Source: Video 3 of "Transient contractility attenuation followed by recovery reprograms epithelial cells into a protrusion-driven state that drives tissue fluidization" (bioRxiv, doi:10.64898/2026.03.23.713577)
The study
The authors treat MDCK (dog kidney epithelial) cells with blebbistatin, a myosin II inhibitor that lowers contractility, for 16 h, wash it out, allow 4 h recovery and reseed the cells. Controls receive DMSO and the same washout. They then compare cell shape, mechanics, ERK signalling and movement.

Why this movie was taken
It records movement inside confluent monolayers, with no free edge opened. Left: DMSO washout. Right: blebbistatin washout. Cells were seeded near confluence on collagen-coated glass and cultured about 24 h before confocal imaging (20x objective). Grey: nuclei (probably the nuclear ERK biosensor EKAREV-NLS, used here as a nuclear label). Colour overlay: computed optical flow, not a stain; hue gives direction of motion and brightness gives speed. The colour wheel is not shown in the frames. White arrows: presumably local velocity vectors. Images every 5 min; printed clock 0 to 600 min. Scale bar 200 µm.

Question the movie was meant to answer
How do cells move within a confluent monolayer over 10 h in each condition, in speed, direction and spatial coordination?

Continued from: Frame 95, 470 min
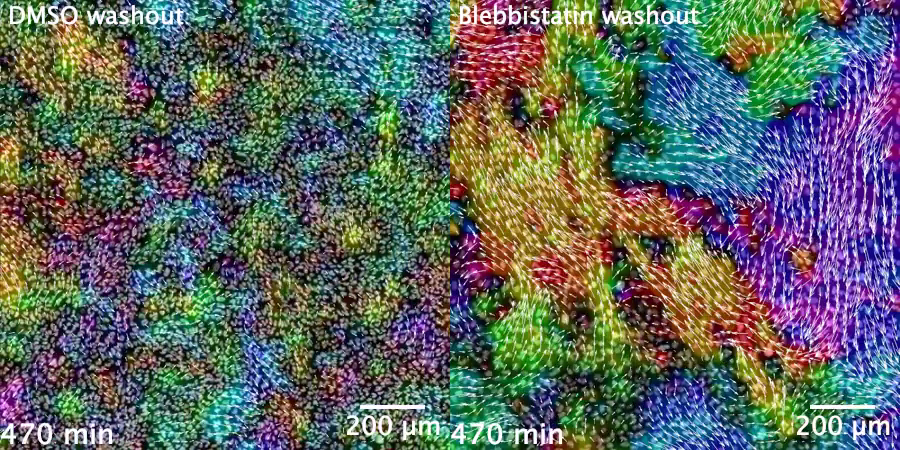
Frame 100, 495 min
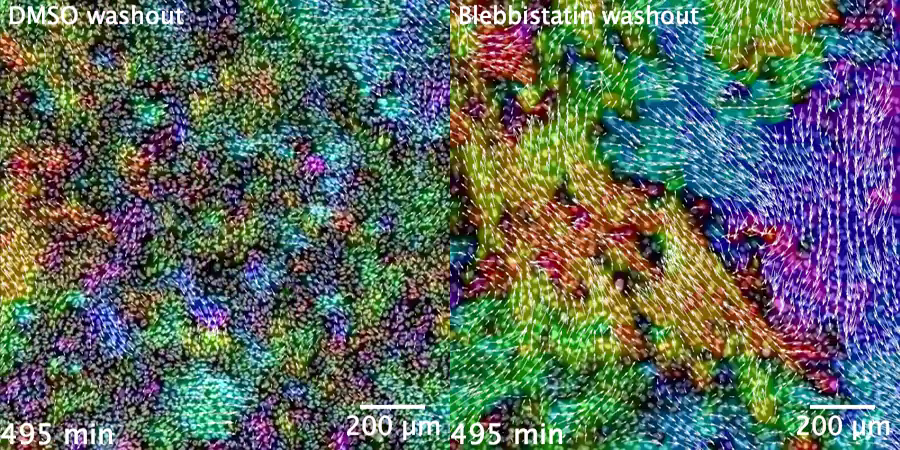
The previously inhibited cells merge the tongue with its parent stream. The slow pocket at its base and many misaligned cells beside it are recruited by 485 min, giving one wide stream instead of the split link I described at 470 min. Much of this group veers together at 485-490 min, then partly turns back by 495 min while a few small contrary patches reappear. Probably, junctional pulling lets neighbours share a turn, although slight drift could add to so rapid a change. The trailing tip stays a narrow finger along a slow-edged border with the neighbour, whose lowest cells still curve around into it. Below, many slow cells join headings that grade into the stream, while remnants of the opposing band lose coherence. The separate upper-left group expands little further and shrinks by 495 min.

Control cells remain slow and crowded. Upper-right and bottom groups keep weak alignment throughout, and the left-edge group strengthens from about 475-485 min. Central patches only a few cells wide mostly fade within 5-10 min.

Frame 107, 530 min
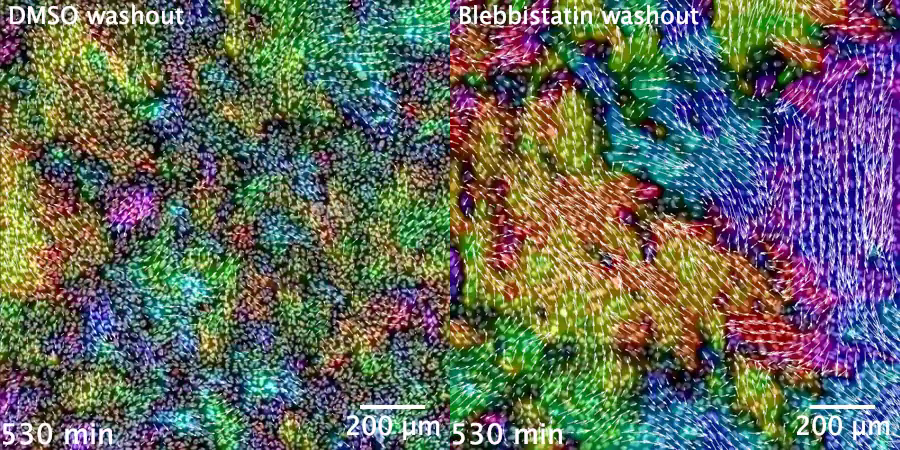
The previously inhibited cells part and then rejoin the tongue and its parent stream. Slow cells open a seam between them at 500-505 min, but by 520-530 min most have realigned into one broad stream, so the merger was briefly interrupted. Around the trailing tip, the steep, slow edge largely gives way to headings that turn from the descending neighbour into the tongue, while the neighbour's outer cells become more uniform. Probably, junctional pulling closes the seam, and cells at the neighbour's foot are drawn round the tip to follow the tongue. Order is lost elsewhere: contrary patches appear at the parent stream's outer edge, and the neighbour's upper part breaks into slow, mixed groups.

Control cells remain slow and crowded, yet the left-edge group strengthens and weak alignment spreads through the upper left from about 510 min. Beside it, a small group fluctuates, then by 530 min moves together more strongly over roughly 100 µm. A tiny contrary spot next to it lasts about 20 min, possibly a division or extrusion. The bottom group weakens, while upper-right alignment persists.

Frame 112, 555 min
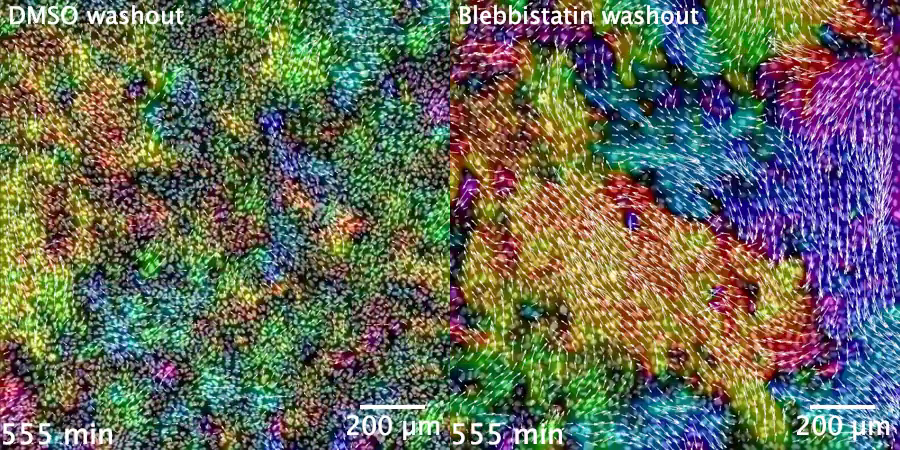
The previously inhibited cells consolidate the merged tongue and parent stream but lose the gradual turn at its trailing end. Most contrary patches at the parent's outer edge are recruited by 550 min, and slow cells along the lower margin join the stream, although some slow, mixed cells return there by 555 min. At the tip, most intermediate headings disappear by 545-550 min, restoring a steep change of direction against the neighbour, and only some return by 555 min, so the easing I described at 530 min was temporary. The neighbour itself veers. Its uniform outer part becomes a graded turn from about 540 min, with a differently directed group spreading in its upper part. Probably, cells turn together through junctional coupling, while those at the tip are drawn into one stream or the other.

Control cells remain slow and crowded. The small, faster group fades by 540 min. The left-edge group persists, and upper-left alignment peaks near 550 min before weakening, so this sheet still coordinates locally without building a fast stream.

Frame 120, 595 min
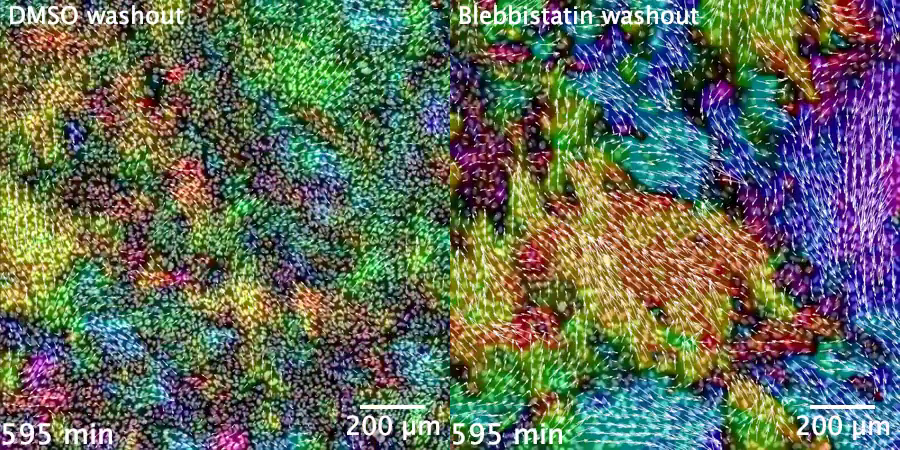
The previously inhibited cells keep their fast collective flow to nearly 10 h, but the merged stream frays at its trailing end. Its core remains aligned, while slow, differently directed cells spread through the tip from about 580 min, leaving a ragged, partly undercut tail by 595 min. Beneath it, a group already moving at 560 min grows into a broad, uniform stream with a nearly opposite heading. Probably, junctional pulling recruits cells on both sides, while competing tractions repolarise those at the tip, so fewer followers join from behind. The neighbour's outer cells also become more uniform as the differently directed fan at their upper end shrinks, but its upper part splits into smaller groups. Long-range coordination therefore survives continual changes in stream membership.

Control cells remain slow and crowded. The left-edge group moves a little more strongly from about 580 min, and upper-right cells move together at 590-595 min. A central patch several cells wide fluctuates for about 20 min without recruiting a stream, so weak coordination persists without the treated sheet's fast flow.

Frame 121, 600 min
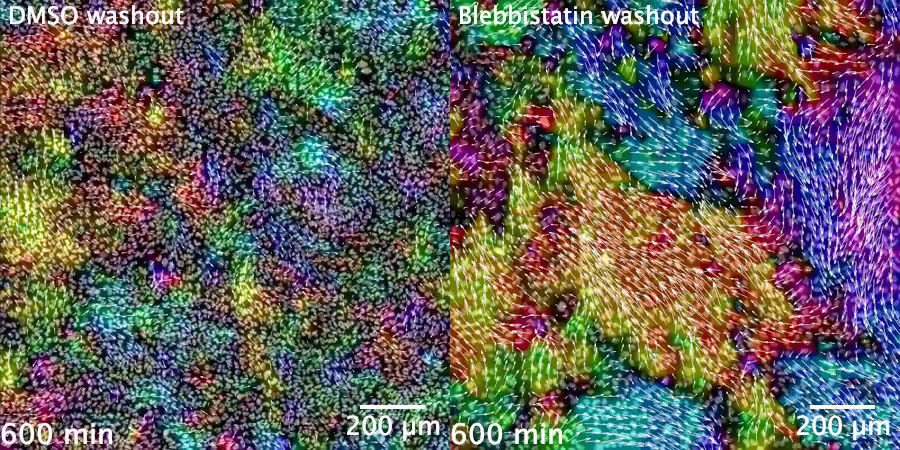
The previously inhibited cells end the 10 h still flowing in fast streams hundreds of micrometres across. The merged stream keeps its heading over these last 5 min, with a few small contrary patches inside it and slow, mixed cells along its ragged trailing end. The nearly opposite stream beneath it and the large neighbour also persist, and the merged stream and neighbour still circulate clockwise. Stream interiors therefore hold direction while their borders keep being renegotiated, probably because junctional pulling aligns neighbours but competing tractions repolarise cells at the edges.

Control cells remain slow and crowded, and headings in several regions shift the same way within this single interval. The upper-right alignment weakens with it, so part of this change is probably slight stage movement rather than cells repolarising; the left-edge group persists. This suits a crowded sheet that creeps in weakly aligned regions.

More than a day after washout, the treated sheet thus stays fluid yet coordinated, suggesting a lasting effect of past low contractility. Wider nuclear spacing could contribute, and one field per condition cannot separate the two.

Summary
These MDCK cells must move within a full sheet, without free space to invade. In such sheets, traction against collagen drives crawling, while junctions transmit forces that can align neighbours. Control cells stay densely packed and slow for 10 h, at about 11 µm/h. Single intervals are noisy, but neighbouring regions creep on different headings for hours: the upper right holds one for nearly 5 h, and the left edge another from about 220 min. Previously inhibited cells move about three times faster, in streams present from 0 to 600 min. A neighbour and a turning stream form a clockwise swirl more than half a millimetre across, closed by about 175-180 min, although its borders repeatedly break up and reform. A tongue grows backwards from the turning stream (290-340 min): its cells head into the parent while its trailing tip recruits followers. It is nearly isolated by 380 min, reconnects by 410-450 min, merges by 485-495 min and frays at its rear from about 580 min. Probably, aligned neighbours pull followers into line while competing pulls reset polarity at borders; neither force nor polarity was imaged.

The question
After blebbistatin washout, cells move faster (about 35 against 11 µm/h, from nuclear displacements), keep direction longer and coordinate over greater distances. Local headings lose half their correlation over roughly 200 µm in the treated sheet but within 100 µm in the control; after 1 h the correlation is about 0.7 against 0.4. Neither sheet moves in one common direction, and treated streams oppose or circle one another. The movie therefore answers the descriptive question clearly for these fields, but only partly for the treatment, with one field per condition. Small field-wide jumps, probably stage movement, add to brief control alignments. The treated sheet is sparser. In the authors' companion ERK movie, however, treated cells move about 2.5 times faster than controls where nuclear density is similar, so density alone is an unlikely cause.

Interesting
First, opposing streams keep meeting at narrow, slow borders (0, 340, 470 min). The turning stream and the band beneath it run antiparallel, so cells there probably shear, whereas at the tongue's tip cells from the neighbour often make a U-turn into it. I am confident of the headings, not the mechanics; traction imaging with labelled E-cadherin would test these.

Second, the tongue's tip moves about 100 µm in 30 min near 310 min, opposite to its cells' own motion, so heading must spread by recruitment from front to rear. In MDCK strips, velocity waves also run backwards, explained by front cells pulling on followers [PMC5990758], and ERK waves can travel against cell flow, at about 2.5 µm/min in MDCK cells [PMC7935486], near the 4 µm/min here. Confidence is high for recruitment, low for ERK. Read ERK ratios along the tip, then inhibit MEK or disrupt junctions. Swirls can also arise from persistent motility and sheet elasticity without alignment [PMC7075903].

Third, treated nuclei are more widely spaced from the start. Past inhibition may have reduced attachment or proliferation, or left cells more spread. I am fairly sure of the spacing; its contribution looks partial. Image cell outlines and compare density-matched sheets across replicate fields.

